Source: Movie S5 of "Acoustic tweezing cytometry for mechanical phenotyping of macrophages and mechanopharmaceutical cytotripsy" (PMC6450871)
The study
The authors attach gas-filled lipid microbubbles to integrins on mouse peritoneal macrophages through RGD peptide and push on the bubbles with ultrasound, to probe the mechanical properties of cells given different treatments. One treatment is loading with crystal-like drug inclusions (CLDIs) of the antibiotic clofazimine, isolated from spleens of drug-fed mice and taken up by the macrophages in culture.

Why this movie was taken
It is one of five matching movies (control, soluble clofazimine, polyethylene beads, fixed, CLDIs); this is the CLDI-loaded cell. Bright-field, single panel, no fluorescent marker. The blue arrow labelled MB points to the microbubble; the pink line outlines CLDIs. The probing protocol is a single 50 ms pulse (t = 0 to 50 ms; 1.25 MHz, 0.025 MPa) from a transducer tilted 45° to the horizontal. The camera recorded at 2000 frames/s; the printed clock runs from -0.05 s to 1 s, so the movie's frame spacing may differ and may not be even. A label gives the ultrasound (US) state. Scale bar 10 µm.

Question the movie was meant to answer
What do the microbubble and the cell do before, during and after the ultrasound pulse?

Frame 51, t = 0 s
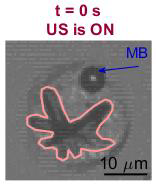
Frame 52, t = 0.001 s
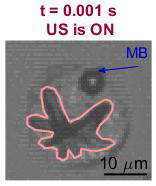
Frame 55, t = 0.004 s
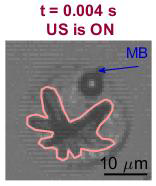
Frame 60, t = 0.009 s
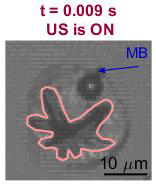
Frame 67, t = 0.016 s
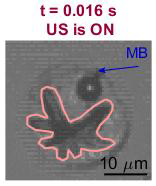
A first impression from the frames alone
Recoil is several-fold slower than loading: the same cell and bubble do not obey linear superposition. Frames and notes: the bubble moves about 0.7 µm in the first 1 ms, 1.2 µm by 4 ms and 1.8 µm by 9 ms, and has almost stopped by 50 ms (3.3 µm). After shut-off it returns only about 0.5 µm in 10 ms and 1.0 µm in 30 ms. Established mechanics: in a linear viscoelastic body under a constant force, removing the force mirrors applying it, minus the little creep still to come. That predicts roughly 1.6 µm back in 10 ms and well over 2 µm in 30 ms. The shortfall is too large to come from an error of a few ms in the US label. Inference: much of the fast initial jump may not be stored cortex strain. The bubble may roll or pivot on its bonds, a slack membrane may be pulled taut, bonds may slip, or the cell may yield early. Alternatively, the acoustic force may start high and fade, so that less is released at shut-off. The single-cell stiffness from the loading phase would then mix attachment slack with cell elasticity.

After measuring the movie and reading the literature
Pushed bubble springs back slower than it yielded
In one drug-crystal-loaded immune cell, an attached bubble moved about 1.9 µm in the first 10 ms of an ultrasound push but came back only about 0.55 µm in the first 10 ms after it, a third of what a simple springy-viscous cell under steady force would give; 3 of 5 single-cell movies (this one, a control and a fixed cell) fall short and 2 do not, and the movies cannot tell whether the cell or a fading push is responsible.

First, what could not be settled: no movie here has a measured force or a usable second pulse, so the cause is untested. A linear cell pushed by a force fading to 31% fits this movie better (rms 0.046 µm) than a cell with a fixed plastic fraction (0.136 µm).

The observation itself holds, for one bubble on one crystal-loaded macrophage. The bubble moved 0.6 µm in the first millisecond, 1.9 µm by 10 ms and 3.3 µm by 50 ms, then came back 0.55 µm in 10 ms and 0.98 µm in 30 ms. A linear viscoelastic body under constant force should return at least 1.65 µm in 10 ms. Observed over predicted is 0.32 (0.28-0.36) at 10 ms and 0.42 (0.39-0.45) at 30 ms, and other trackers agree. A 5 ms late shut-off does not close the gap, and no single time shift does. Two of the first reader's points soften: creep was still running at 50 ms, and the final 1.1 µm residual is close to ordinary viscous flow.

Across single-pulse movies, 3 of 5 fall short: this cell, the fixed cell (0.37) and, mildly, the control (0.69). Two of 5 do not: soluble drug 1.06, beads 1.76, reversed. Each condition has one cell, and those other bubbles move only 2-4 pixels. The two exceptions argue against a shared clock or drive fault; they also stop any general claim.

I lean, at about 0.4, to a linkage that slips, breaks bonds or yields. It fits the fixed cell best and the control slightly better, but misfits the crystal cell, whose recoil is delayed as well as short. A bubble-specific loss of force is close behind, about 0.3: force was calculated, not measured, although bubble radius stayed steady. Rolling or slack remains possible; rotation is invisible.

The source paper partly has this. Figure 2 plots recovery slower than creep in every group, and the text notes slow recovery and permanent deformation. The passages I read contain no superposition test, and Figures 1, 4 and S1 add no recovery data. This cell's recovery constant, 100 ms, is three times its group's 33 ms, so it is atypical.

The nearest known work, PMC11935143, found that acoustically pushed beads on adherent cells need a plastic term of either sign beyond superposed creep. What is left is the same check on microbubbles and macrophages: a caution that stiffness read from loading alone assumes a constant force and a linear cell, at least one of which fails here.

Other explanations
(1) Force on this particular bubble fades during the pulse, about 0.3. For: best S5 fit; force was calculated, not measured; from established bubble physics a radius near 3 µm lies close to resonance at 1.25 MHz, where small shell changes alter force (inference). Against: needs about a 70% loss with radius steady within about 3%; S2 and S3 want the opposite; fitted fade differs across S5, S1, S4 (final force 0.31, 0.36, 0.05), so a shared drive fault is unlikely. A flexible curve can also mimic yield or strain stiffening. (2) Rolling, pivoting or slack, about 0.12. For: big first-millisecond jump; centre spot brighter after pulse (152 to 172), hinting at height or focus change. Against: path collinear, two-thirds finally recovered; rotation cannot be seen; no usable second pulse. (3) Crystal arms or cytoplasm dragged back slowly, about 0.08: right-arm texture shifted about 1.1 µm, then 0.6 µm at 60-100 ms, but correlation only 0.70-0.85 and mask overlaps the bubble. (4) Late or residual pulse, about 0.05: no single shift fits; Methods give 62,500 cycles at 1.25 MHz = 50 ms. (5) Post-pulse clock wrong by 10x, about 0.05: would make S5 and S1 nearly symmetric, but S2 and S3 would recoil too fast and published recovery constants would be off; not excluded without raw frames.

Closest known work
Nearest: PMC11935143 (opened at passages): acoustically pushed RGD beads on adherent cells; creep and relaxation needed a plastic term on top of superposed power-law creep, positive (incomplete recovery) or negative (quicker recovery), positive values attributed to bond slippage or breakage. Same: acoustic load on integrin linkage, failure of simple superposition in both directions between cells. Differs: microbeads, device, cells. Left as new: the same check on microbubbles on macrophages, and one cell whose recoil is delayed beyond a constant plastic fraction. PMC6450871 (source, opened): creep faster than recovery measured and plotted. PMC7417586 (opened at passages): cells recover only partially after one magnetic pulse; collagen gels show incomplete, more fluid-like recovery against superposition. PMC8144563 (opened at passages): relaxation not fitted. Bonakdar 2016 seen only as a citation; not opened.

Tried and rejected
Rejected for S5: tracking artefact (three trackers), few-millisecond timing error, sideways escape, large bubble shrinkage. Not rejected: bubble-specific force fade. It fits S5 best, so my earlier dismissal was too strong. First tracker run gave no output. S6 repeat-pulse slack test unusable: coarse sampling, bubble ends on the other side of the crystal, cell disrupted. End residual alone does not show non-linearity. Supplement page 2 could not be shown.

